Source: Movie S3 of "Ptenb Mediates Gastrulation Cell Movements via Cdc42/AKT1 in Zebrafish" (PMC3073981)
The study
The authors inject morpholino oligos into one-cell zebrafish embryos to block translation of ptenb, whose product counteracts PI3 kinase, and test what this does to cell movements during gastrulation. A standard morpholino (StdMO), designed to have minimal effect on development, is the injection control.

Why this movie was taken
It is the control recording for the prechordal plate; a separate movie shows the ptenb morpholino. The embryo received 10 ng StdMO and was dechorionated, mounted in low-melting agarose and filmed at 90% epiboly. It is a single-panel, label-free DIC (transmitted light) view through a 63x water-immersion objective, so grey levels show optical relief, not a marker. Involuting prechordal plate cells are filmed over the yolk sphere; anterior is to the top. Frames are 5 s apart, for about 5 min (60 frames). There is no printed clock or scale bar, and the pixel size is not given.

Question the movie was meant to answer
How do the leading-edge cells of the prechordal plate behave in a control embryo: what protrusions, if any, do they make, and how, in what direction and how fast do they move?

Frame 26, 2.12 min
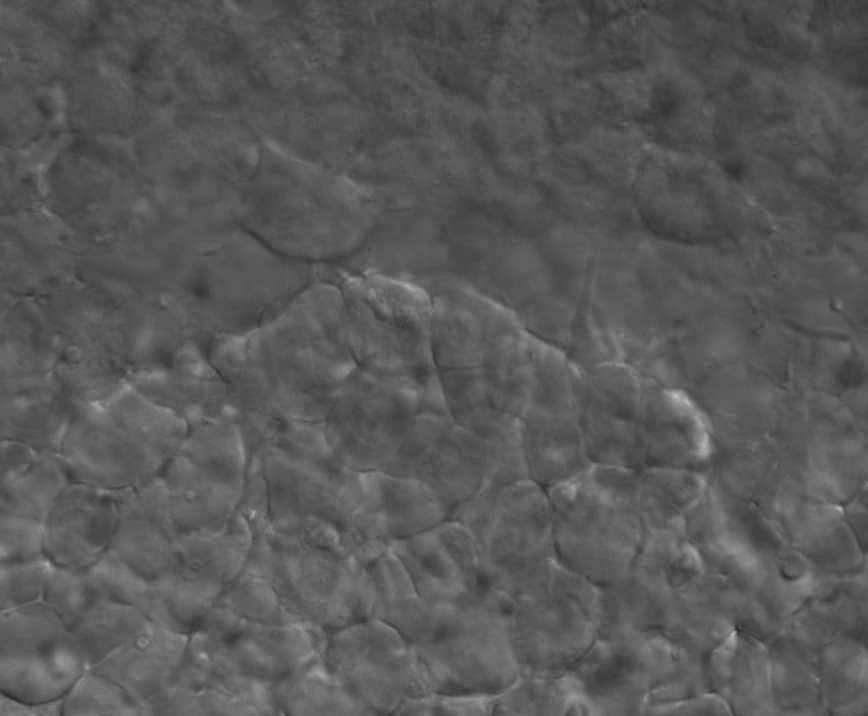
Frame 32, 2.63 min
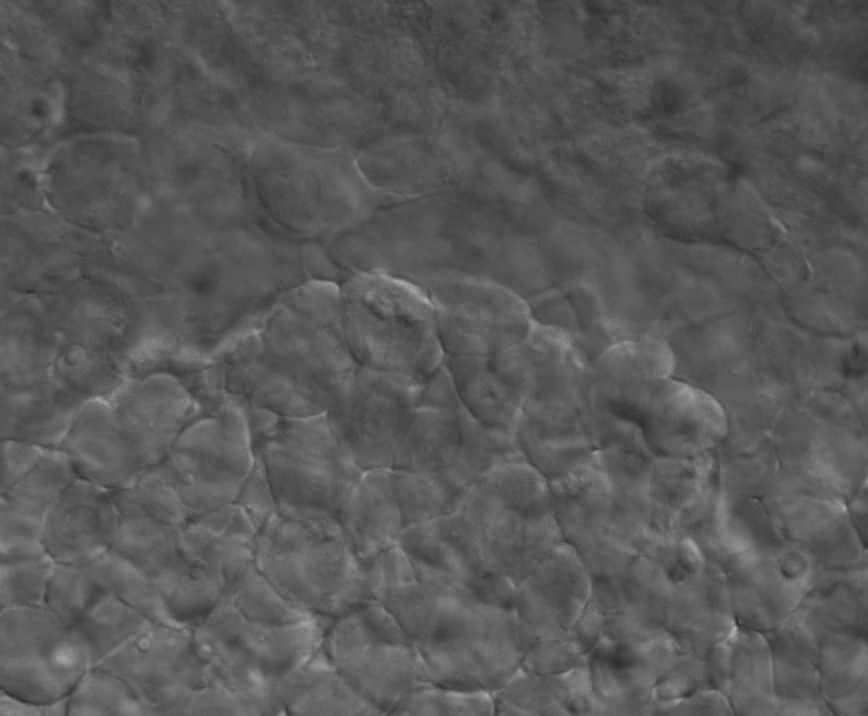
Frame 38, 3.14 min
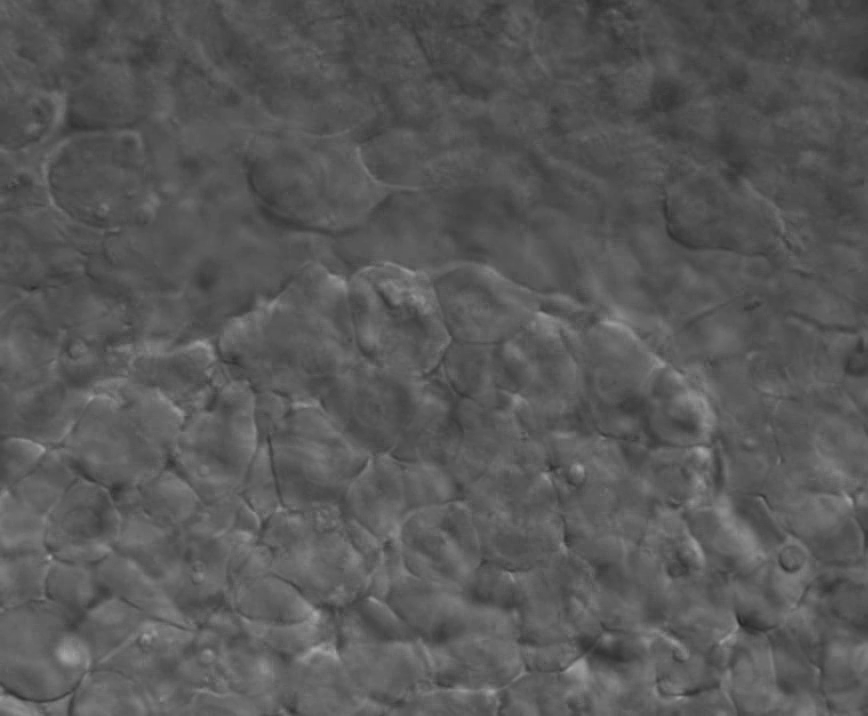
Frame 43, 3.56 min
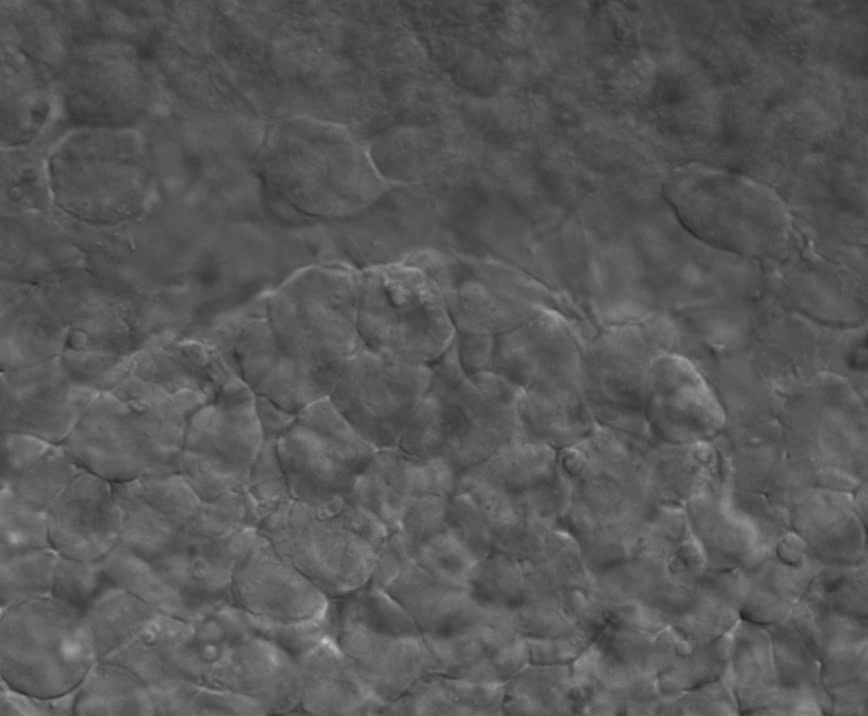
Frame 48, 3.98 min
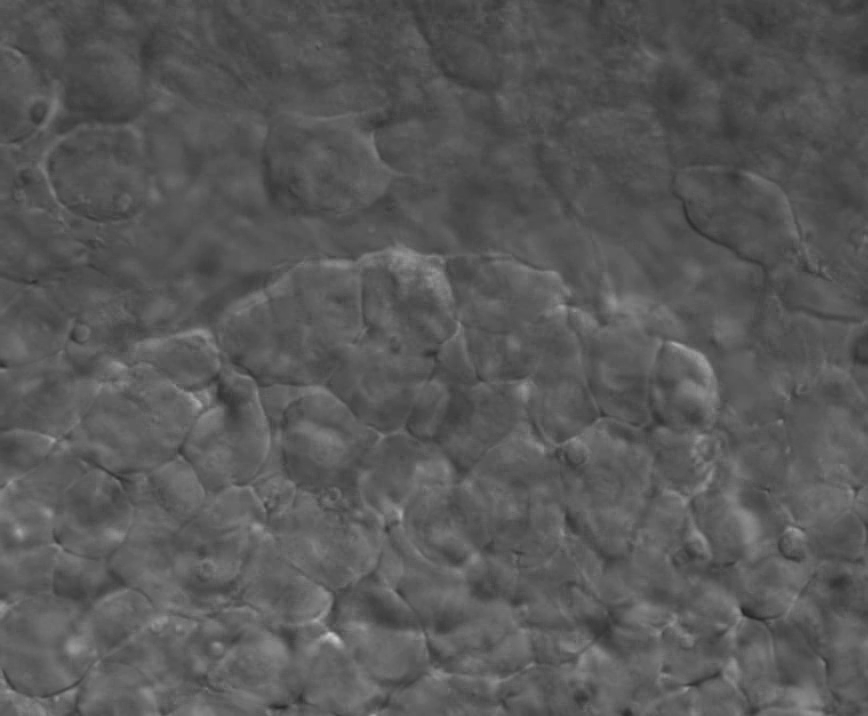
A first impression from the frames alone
The lead cell draws away from the cohesive plate on thin strands, which fray, and the cell then rounds up. Seen: the lead cell touches the apex at the start. From about 1.95 min fine strands are exposed between its base and the front plate cells. They lengthen as the gap opens and are reduced to wisps after about 3.2 min. The cell becomes round and almost without processes by 5.00 min. From other work, prechordal plate cells are held together by E-cadherin, and contact with neighbours helps orient protrusion. Inference: the strands may be membrane tethers or retraction fibres left by a failing contact, and losing that contact may cost the cell its protrusion and polarity. A single cell cannot show cause.

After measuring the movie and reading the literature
Front cell parts from plate on thin strands
In one control zebrafish embryo, one cell at the tip of the advancing head mesoderm moved its rear off the tissue and fine strands bridged the gap for about 1.7 minutes; it also became rounder, mostly before the strands faded, but whether losing contact caused this cannot be told.

What cannot be tested comes first. This is one cell in one unlabelled focal plane, with no lineage marker, no z-stack and no manipulation. Cause, strand ownership and plate identity are untested, and the two other movies opened contain no tracked repeat.

What is seen is a spread cell on the apex of the prechordal plate, its base against the front row and a lobe pointing forward. From about 1.95 min two fine edges bridge its base and the plate. Their contrast is about three times that of a blank stretch at frames 26-30 and remains above it to about frame 44, with residue to about frame 50. One appears to break at frames 39-41, leaving a stub near the cell's base. The strands thus last about 1.7 min, longer than the first reader thought.

The gap opens in stages, at frames 13-15, 25-29 and 37-51, peaks near 8.5 µm and then narrows. In frames 24-30 the base moves at about 7.4 µm/min while the plate hardly moves. The scale comes from Fig. 8E, which is frame 1. Rear release with retraction fibres or tethers is the likeliest reading, but strands reaching forward from plate cells are not excluded; one rises from the plate at frames 56-57.

The evidence on cause is mixed. Against contact loss as the cause of rounding, the forward lobe is already shortening at frames 17-25, circularity has risen from 0.53 to 0.75 by frame 25, and a new lateral spike grows after the base moves off. By frame 41, before the strands fade, most of the change in circularity, aspect ratio and area is done. For it, aspect ratio and area change more after frame 25 than before, and the spike then shrinks. These are single hand traces, and frame 60 carries an abnormal image step and a local sharpening. Of two other cells free of the plate in this plane, one becomes protrusive and one stays rounded.

In S4, two round cells sit at the morphant plate front; one stays in contact and the other has an ambiguous early gap. S1 was only sampled.

The source says leading cells protrude in front and adhere behind, and suggests that rear contact supports polarity; the passages read do not mention this separation. Mesendoderm cells alternate run and tumble phases even without mesendoderm neighbours, so rounding need not require contact loss. What remains new is one visible separation. Its causal reading is neither shown nor excluded.

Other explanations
1. Contact loss causes rounding: about 15%, as above. Other cells lying free of the plate in this plane are split: 1 of 2 (upper right) becomes strongly protrusive at f28-60; the other (upper left) stays rounded without a clear forward process at f36-60, though it abuts cells on its left. So they do not decide it.
2. Strands are protrusions of front plate cells: about 25%. For: plate cells bleb and extend processes, and a strand rises from the plate at f56-57. Against: the gap at f24-30 opens by the base moving off, and the stub is at the base.
3. Normal alternation of protrusive and rounded phases, unrelated to contact: fits the shape change about as well as any; not tested here.
4. Rounding before division: about 5-10%. A nucleus-like disc is visible at f54-59, weakly against it; the movie ends too soon.
5. Focus change: may add to frame 60 but does not explain strands with steady geometry over 20 frames.
6. Never a plate cell, only a neighbour touching it: not testable without a marker.

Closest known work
Nearest opened: PMC5010735 (passages read). Zebrafish mesendoderm progenitors, including single cells in hosts without mesendoderm, alternate runs with directed actin-rich protrusions and blebbing tumbles. Same: protrusive state changes without plate contact. Differs: lateral or transplanted cells, earlier stage, no strands or separation in the passages read. Left as new: only this one visible separation at the plate front, with its strands.
PMC3073981 (source, passages and Fig. 8): same movie; front protrusion and rear adhesion, not this event.
PMC2994655 (passages): plate leading-edge blebs, filopodia and lamellipodia; AFM pulls membrane tethers from isolated plate cells, so the tethers are artificial.
PMC4339552 (passages): control plate speed 2.38 µm/min; dividing plate cells are said to lack protrusions. It cites Dumortier et al. 2012 (PMC3479507), directionality transmitted through cell contacts, which I tried to open but was unavailable. That paper may contain the decisive comparison of isolated cells.
PMC6365057, PMC7609436, PMC2565064 (passages): plate protrusion, cohesion or process counts; no such separation in the passages seen.
PMC11081009 (search opening only): retraction fibres are left behind migrating cells.

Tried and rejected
Whole-field drift as the cause of the gap: rejected, as base and plate edge move differently in the same frames. Noise as the strands: rejected by contrast and steady geometry, although only one blank stretch per frame was used and it was itself high before f26. A single-step opening of the gap: withdrawn, because the measured gap also widens at f13-15 and f37-51. 'Most rounding precedes the strands': withdrawn, because only circularity supports it; kept only as 'most precedes their fading'. Complete absence of processes at 5.00 min: a short right spike remains, and the owner of a line at the upper left is unclear. S4's round cells as detached controls: rejected. No repeat tracing was done, so the shape values have no error estimate.

